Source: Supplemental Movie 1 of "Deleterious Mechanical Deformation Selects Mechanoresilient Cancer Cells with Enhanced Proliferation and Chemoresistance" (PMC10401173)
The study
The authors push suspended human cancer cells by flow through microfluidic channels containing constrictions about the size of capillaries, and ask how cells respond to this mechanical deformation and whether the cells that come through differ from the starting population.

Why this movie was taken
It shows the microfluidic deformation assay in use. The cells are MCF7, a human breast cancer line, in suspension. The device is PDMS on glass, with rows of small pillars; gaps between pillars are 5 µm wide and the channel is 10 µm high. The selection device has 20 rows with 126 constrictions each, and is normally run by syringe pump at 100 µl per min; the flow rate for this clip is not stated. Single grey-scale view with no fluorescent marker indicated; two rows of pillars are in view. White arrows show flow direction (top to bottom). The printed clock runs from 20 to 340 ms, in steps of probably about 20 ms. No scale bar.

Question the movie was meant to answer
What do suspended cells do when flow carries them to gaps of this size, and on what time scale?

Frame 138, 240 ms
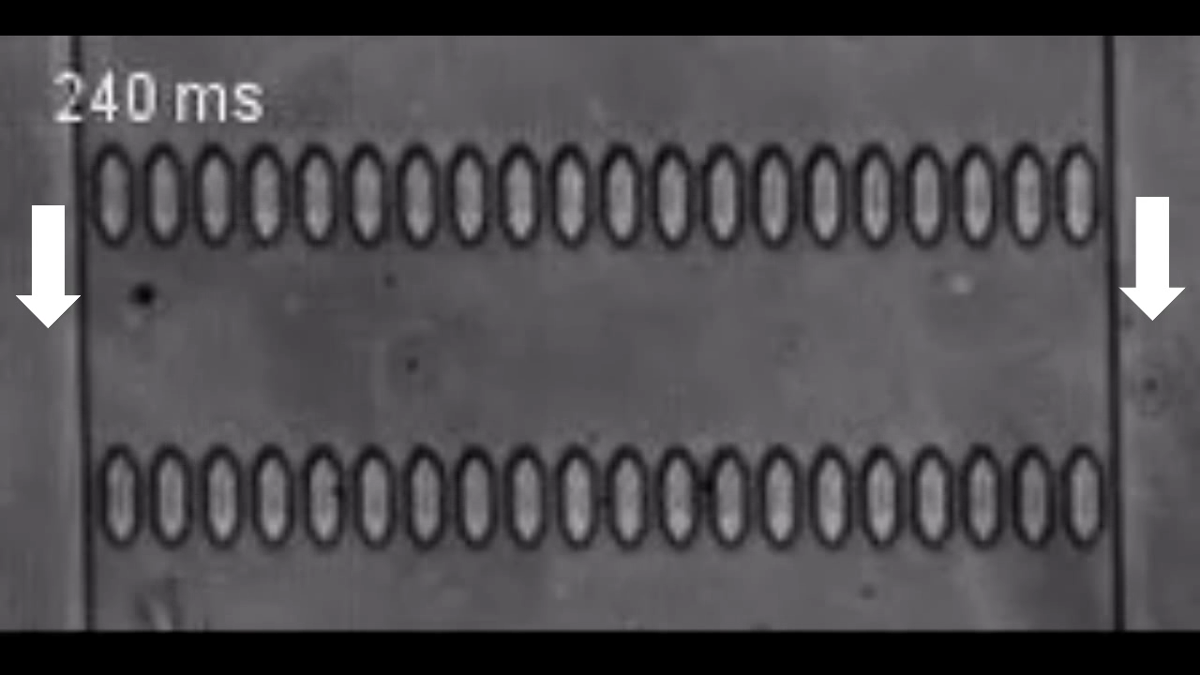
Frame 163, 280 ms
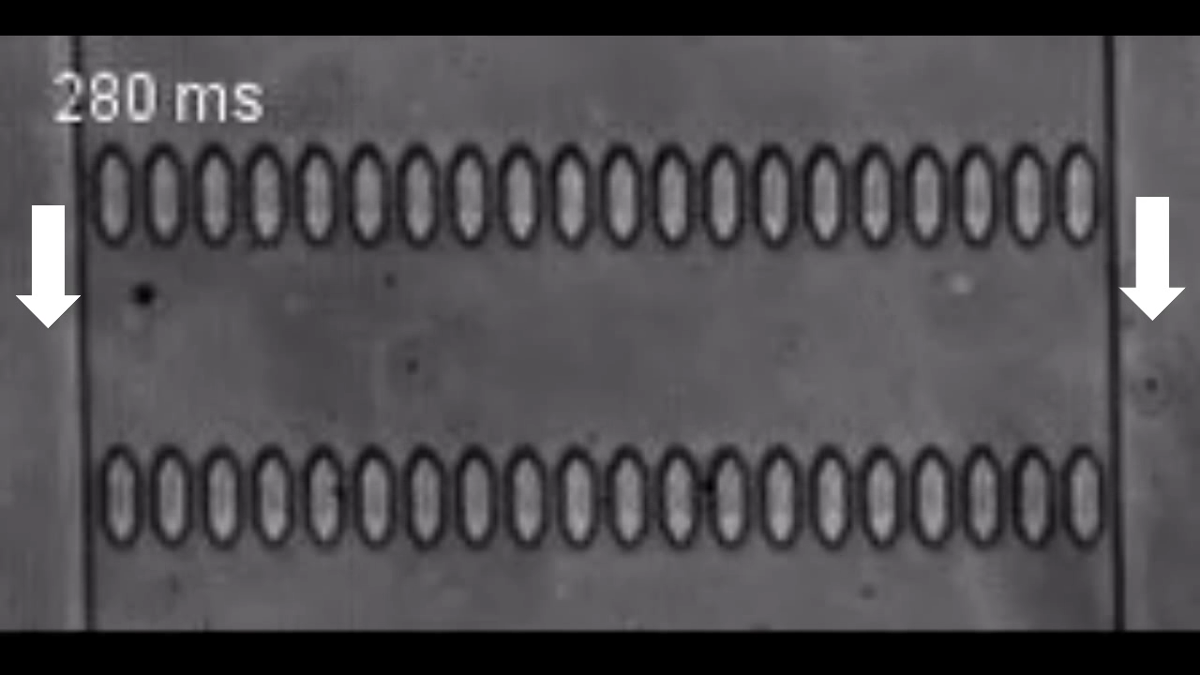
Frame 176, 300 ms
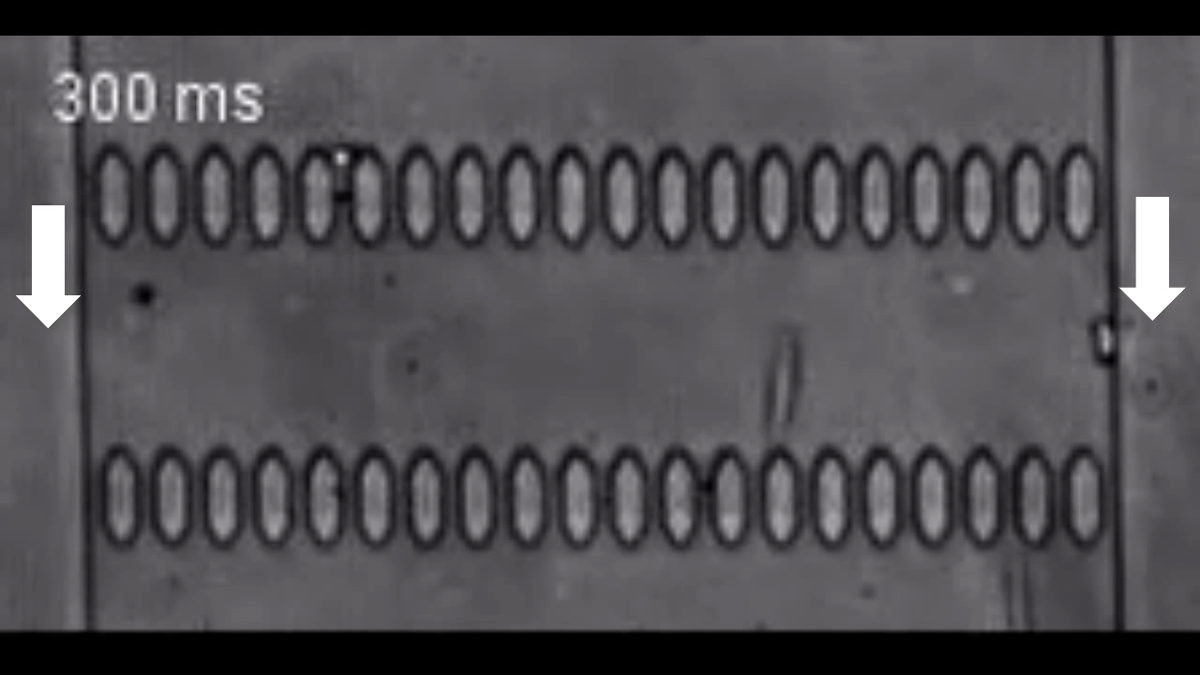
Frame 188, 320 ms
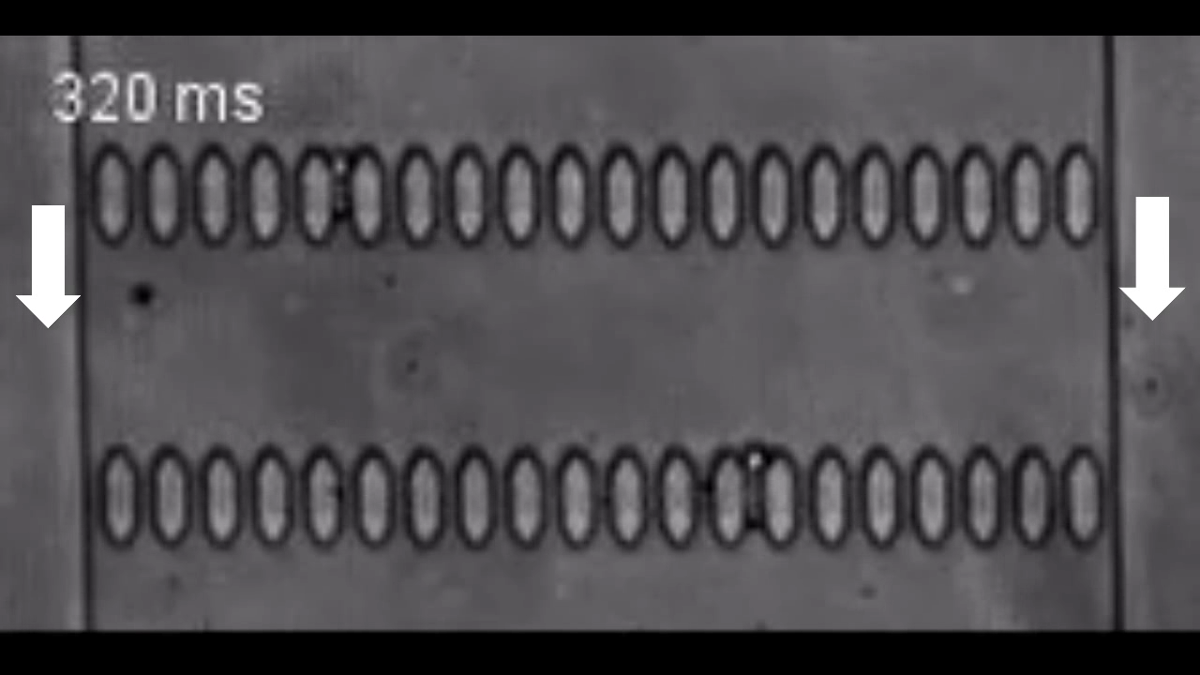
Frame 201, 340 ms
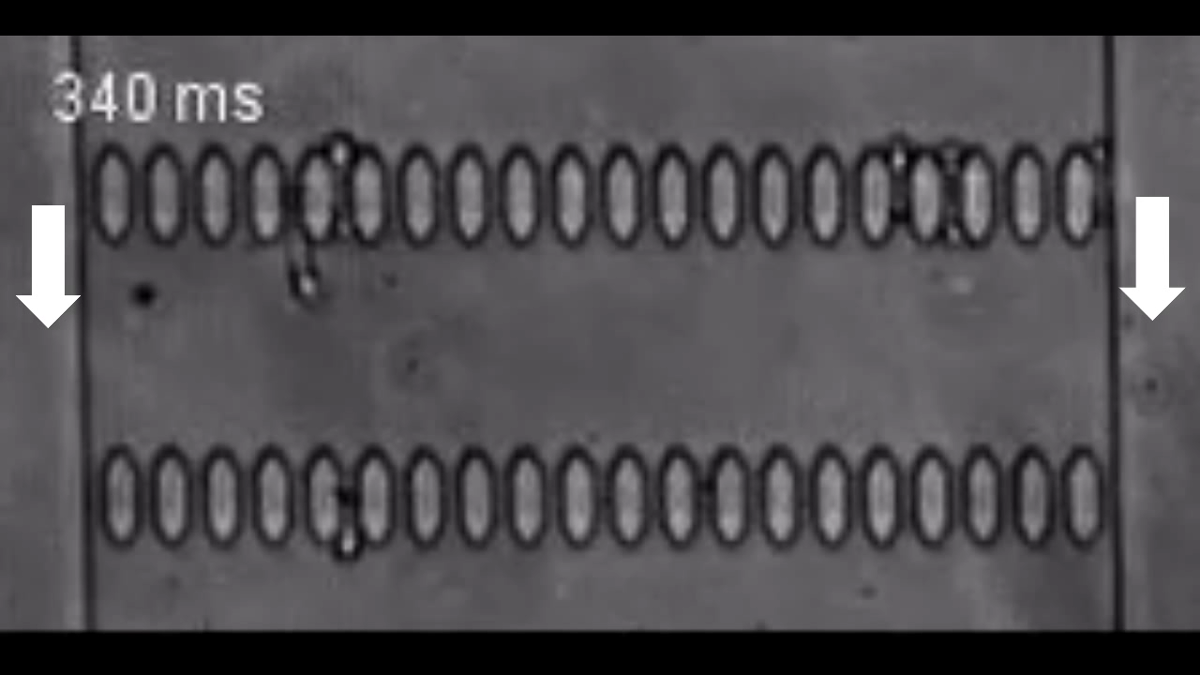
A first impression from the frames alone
Possible local traffic jam: a slow cell, a cell behind it, and a cell using the next gap. Frames: one gap is occupied in three successive steps, with the front advancing only slightly between 300 and 320 ms. At 340 ms its rear bulges upstream again, the adjacent gap holds an emerging cell, and the downstream gap holds another. Nearly every other occupied gap cleared in one step. Inference: a slow or large cell may hold its gap, so followers queue or divert to the neighbour. A sequence of unrelated fast cells in the same streamline would look alike. If real, passage depends on neighbouring cells as well as cell stiffness.

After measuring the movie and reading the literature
Apparent cell queue is not shown
One narrow gap holds a cell in three snapshots 20 ms apart, but the cells cannot be told apart, so the apparent traffic jam may simply be different cells using the same gap during the busiest moment of the clip.

The test that would decide this, following each cell between images, cannot be run on this movie. Steps are 20 ms and the clip stops at 340 ms. Whether one cell held the gap, and whether another was diverted, is therefore untested.

What is seen is one event. MCF7 cells pass rows of 5 µm gaps. Upper gap 5 is empty at 280 ms and filled at 300, 320 and 340 ms; at 340 ms the adjacent gap and the gap downstream are filled too. The file holds 17 distinct, aligned images. Of 21 gap occupancies with a following image, 19 had cleared by the next one; both exceptions are this gap.

Between 320 and 340 ms the rear of the material moves upstream, at every threshold tried. I infer that more than one cell used the gap by then. Length rises from 79 to 115 px, but that is threshold-sensitive and other gaps hold equally long material, so I do not rely on it. The 300 and 320 ms cells correlate at 0.67, while each matches a cell elsewhere at 0.84. Identity is undecided.

Neighbour dependence finds no support. Over the whole clip, adjacent gaps are filled together twice against 1.61 expected, and a neighbour is filled in the next image twice against 1.63. These small counts cannot exclude a modest effect. One emerging cell leans towards the occupied gap more than two others do (10-13 px against 2.4 or less), which fits reduced flow there, but it is a single cell.

Some measurements go against simple coincidence. A run of three occurs in only 2-4% of simulations, although it was picked after the fact and the looser repeat count gives p=0.20. Upper gaps are followed by the same column below three times against 0.90 expected, p=0.049 uncorrected, two of the three from this event. A shared streamline would explain that. I put different cells at about 50%, a held cell plus follower at 35%, one cell throughout at 10%.

None of the five other movies opened has a row of gaps. The paper shows a large cell held for 2.86 s, widely varying micropipette entry times, lower flow with cells than buffer, and mentions clogging, but I found no neighbour effect. Diversion by an occupied channel is known for neutrophils, and redistribution to free pores for colloids. The event is real; the traffic-jam reading is unproven and of low interest.

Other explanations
A. One cell held from 300 to 320 ms, then a follower or a tandem pair at 340 ms: about 35%. For: front and rear both move forward a little (19 and 8 px); the run of three is uncommon by chance (2-4%); slow MCF7 cells exist in the paper (2.86 s in one gap, Fig. S3d; entry times up to about 200 s in the micropipette, Fig. S2d, a check, another device and drive). Against: no identity match; 68 and 79 px are not long among 27 cells, so 'large cell' has no support.
B. Diversion of the gap 4 cell by an occupied gap 5 (can accompany A): about 8%. For: n=1 emerging cell is displaced 10-13 px towards gap 5, against 2.4 px or less for two other exiting cells. Against: no enrichment of neighbours in the same or next image; approach not imaged; sideways lean also occurs on entry with free neighbours (5 degrees).
C. One cell in all three images: about 10%. Against: rear moves upstream. A cell that changes shape is not strictly excluded.
D. Preferred gaps or streamlines: can accompany any of these. Same-gap reuse over the clip 9 pairs against 7.2, p=0.28; same-column p=0.049.
E. Frozen frames or drift: rejected.

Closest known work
Nearest, opened: PMC7220926, neutrophils at branches. The first cell raises the branch's hydraulic resistance and biases the next to the other branch. Same diversion idea; differs in active chemotaxis without imposed flow, over minutes.
PMC6102238 (opened): colloids in ten parallel slits; particles are redistributed from clogged to free neighbours. Differs in permanent clogs, Brownian particles, fixed pressure.
PMC4667223 (opened): cells that occlude filter pores lower total flow, and retention rises with cell density. Bulk readout only.
PMC7711308 (opened): constriction transit times; no neighbour effect in the passages returned. PMC8113687 (opened): no passage matched my terms.
PMC6592940, PMC9803713 (search openings only): clogging in parallel channels.
From memory only: some transit-time papers account for occupied neighbouring lanes; the one I tried was not available.
Left as new: only a possible transient version with flowing cancer cells at 20 ms scale, and this movie does not demonstrate it.

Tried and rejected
Frozen frames and drift as causes: rejected. Shape correlation as an identity test: uninformative. Whole-clip neighbour enrichment, same image and next image: none. Preferred-gap test: no significant excess. Length at 340 ms as proof of two cells: withdrawn, threshold-sensitive and other single gaps reach 116 px. First exit-lean angles used windows that included part of the next gap; replaced by narrower windows. Upper gap 0 signals dropped because the box overlapped the printed clock (inference); event list curated by eye. Absolute dwell and speed not computed: exposure and flow rate unknown.

